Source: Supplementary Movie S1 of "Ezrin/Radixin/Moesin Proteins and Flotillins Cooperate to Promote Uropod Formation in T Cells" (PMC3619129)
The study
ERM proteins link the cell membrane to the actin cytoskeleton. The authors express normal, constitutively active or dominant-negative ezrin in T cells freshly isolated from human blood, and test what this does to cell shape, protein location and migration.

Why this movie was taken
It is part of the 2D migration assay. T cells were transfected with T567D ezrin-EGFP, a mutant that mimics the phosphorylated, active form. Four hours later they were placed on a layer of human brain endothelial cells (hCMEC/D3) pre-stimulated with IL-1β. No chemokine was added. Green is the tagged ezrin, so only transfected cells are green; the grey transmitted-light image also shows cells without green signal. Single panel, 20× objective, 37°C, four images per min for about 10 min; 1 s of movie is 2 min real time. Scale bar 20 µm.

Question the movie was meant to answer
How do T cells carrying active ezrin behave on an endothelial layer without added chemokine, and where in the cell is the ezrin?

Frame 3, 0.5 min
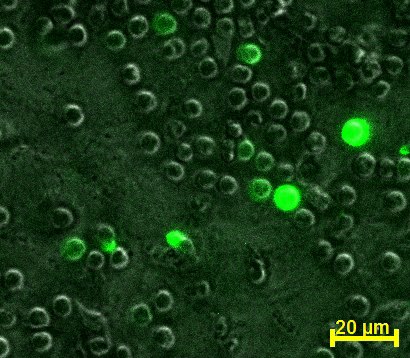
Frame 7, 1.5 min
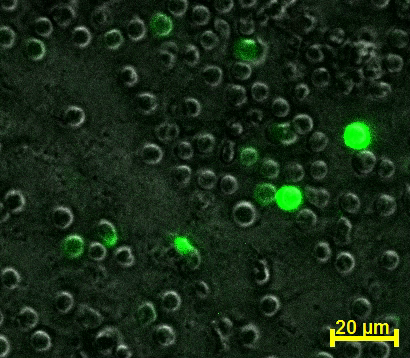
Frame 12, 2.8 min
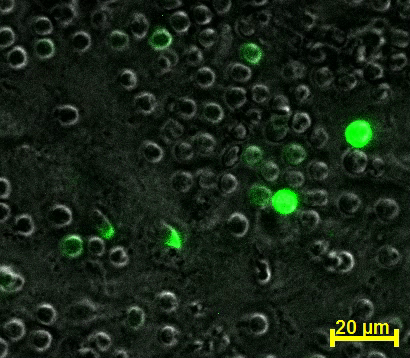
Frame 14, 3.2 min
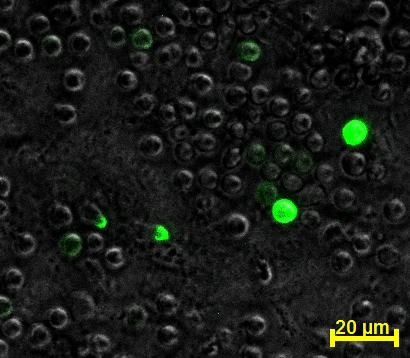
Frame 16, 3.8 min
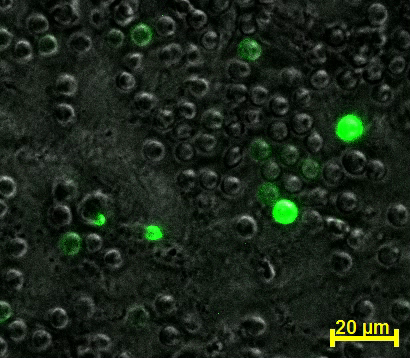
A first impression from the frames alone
During reversal the protrusion swaps sides while the ezrin mass stays put and keeps its rear role. Seen: the weakly labelled front collapses on one side of the ezrin mass and a new body opens on the other within about 30-45 s, while the mass barely moves. The cell then crawls away with the same mass behind it. Known: in reorienting T cells, a uropod may be carried round in a turn or be dissolved and rebuilt. Inference: a phosphomimetic ezrin cap that cannot be switched off by T567 dephosphorylation might act as a stable rear anchor, so the cell flips its front instead of disassembling its rear. At the flip the ezrin briefly stretches into the old front's space, so passive collapse of that front onto the cap is an alternative. This is one event in one cell.

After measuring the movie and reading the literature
Crawling T cell reverses around its ezrin cap
One T cell carrying always-active ezrin reversed direction by losing its front on one side of the bright ezrin patch and opening a new front on the other side; the authors already point out this cell's reversal, and what the pixels add is that the patch stayed in one piece and almost still during the swap.

What cannot be tested here comes first. The suggestion that always-active ezrin acts as a rear anchor needs reversals in cells with normal ezrin, markers for actin and myosin, and faster, unsaturated imaging. None exists: there is one movie and one reversal, in one of the two steadily crawling capped cells.

The reversal itself is real. The cell crawls to the lower right with a bright mass of T567D ezrin-EGFP at its back and a faint lobe in front. The mass then almost stops: over frames 7-9 it moves 0.1-0.4 µm per 15 s, against 0.6-1.5 µm before and 1.1-1.4 µm after. In that pause the old lobe shrinks and is gone by frame 9, while a new edge on the opposite side is faint at frame 7 and strong by frame 9. The cell then leaves toward the upper left with the ezrin again behind it. Neighbouring unlabelled cells move normally in these frames, so the pause is not a timing error.

The mass is one connected object in 13 of 13 frames at four brightness thresholds. That argues against complete dissolving and re-forming, but not against exchange faster than 15 s. Several measurements limit the claim. The bright area shrinks during the swap, when the display scale also changes, and dim ezrin lies on both sides. At frame 9 the cap tip enters the old front's space, so part of the event may be collapse of that front. Most tellingly, a pause does not mark a reversal: the same cell's cap pauses again at frames 22-24, and the other capped cell slows at frames 6-9, both without reversing.

The cause therefore stays open. The authors' photobleaching shows T567D ezrin largely immobile (0.25 mobile, against 0.74 for wild type), and they propose that the cap blocks protrusion locally and favours it opposite. This fits a lasting cap, but a cap that merely marks the rear would look the same. In reversing neutrophils without any ezrin mutant the two ends also compete and myosin relocates late, and an ezrin T567 inhibitor did not significantly change the rear's response.

The event is not new. The paper says that migrating cells occasionally changed polarity, cap position and direction together, and names the cell on the right of this movie. The only addition is descriptive and rests on one cell: the cap changes pole relative to the cell body while staying almost still on the substrate for about 30 s. Comparing many reversals with wild-type and T567D ezrin at 1-2 s intervals would show whether the mutant matters.

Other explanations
1. Passive collapse of the old front onto the cap as the whole account (about 28%). For: the lower-right lobe shrinks from frame 7 to 8 and the cap tip is in its place at frame 9. Against: the new arc is visible at frames 7-8, before the old lobe has gone. 2. Ezrin partly dissolves and re-forms, or flows across, between frames (about 9%). For: smaller bright area at frame 8 and dim green on both sides, though the display scale changed at the same frame. Against: one object and a continuous centroid at every threshold; exchange faster than 15 s is not excluded. 3. Ordinary turn with the uropod swept round (about 2%). Against: the cap stops and retraces its path along one axis. 4. Drift, splice, or two cells confused (about 1%). Against: stable debris, normal movement of neighbours, and the likely time gap at 13-14, after the event. Possible trigger, untested: a dark shadow with a pale arc, perhaps a passing out-of-focus cell, lies at the upper left in frame 6.

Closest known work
Nearest: PMC3619129 (opened), the source paper: the same cell and reversal in words. Left as new: only the detail that one compact mass stays nearly still on the substrate for about 30 s while the front changes sides (1 cell). PMC8595366 (opened): optogenetic reversal of HL60 neutrophils in channels; the stimulated rear gains front activity and the cell reverses before the old front shuts down, with myosin II redistributing later; the ezrin T567 inhibitor NSC668394 had no significant effect on rear responsiveness. Same: two ends briefly compete and a rear component lags. Different: induced, confined, another cell type, no ezrin imaging. PMC2808253 (opened): T cells without microtubules turn often and lose a stable uropod although ERM proteins still cluster; no T567D reversal. PMC7073024 (opened, review): ERM dephosphorylation at the new front and phosphorylated ERM at the rear. PMC2276041 (opened, review): T cells in collagen show rapid oscillating random migration. PMC3826749 (abstract only): ERM and CD43 at the uropod.

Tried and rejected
Stage drift (debris template). Repeated frames (differences never near zero). Global timing slip at the pause (neighbours move normally). Threshold dependence of the cap path (same at four thresholds). The pause as a signature of reversal: rejected, it also occurs without one. Total cap fluorescence as a test of conservation: dropped, because of saturation and a display shift that also changed the round bright cells and the other capped cell. A second reversal: none in the other crawler. Cell outlines: not tried, for the reason given above. Literature searches for ezrin-cap or uropod reversal in T cells found no closer paper.

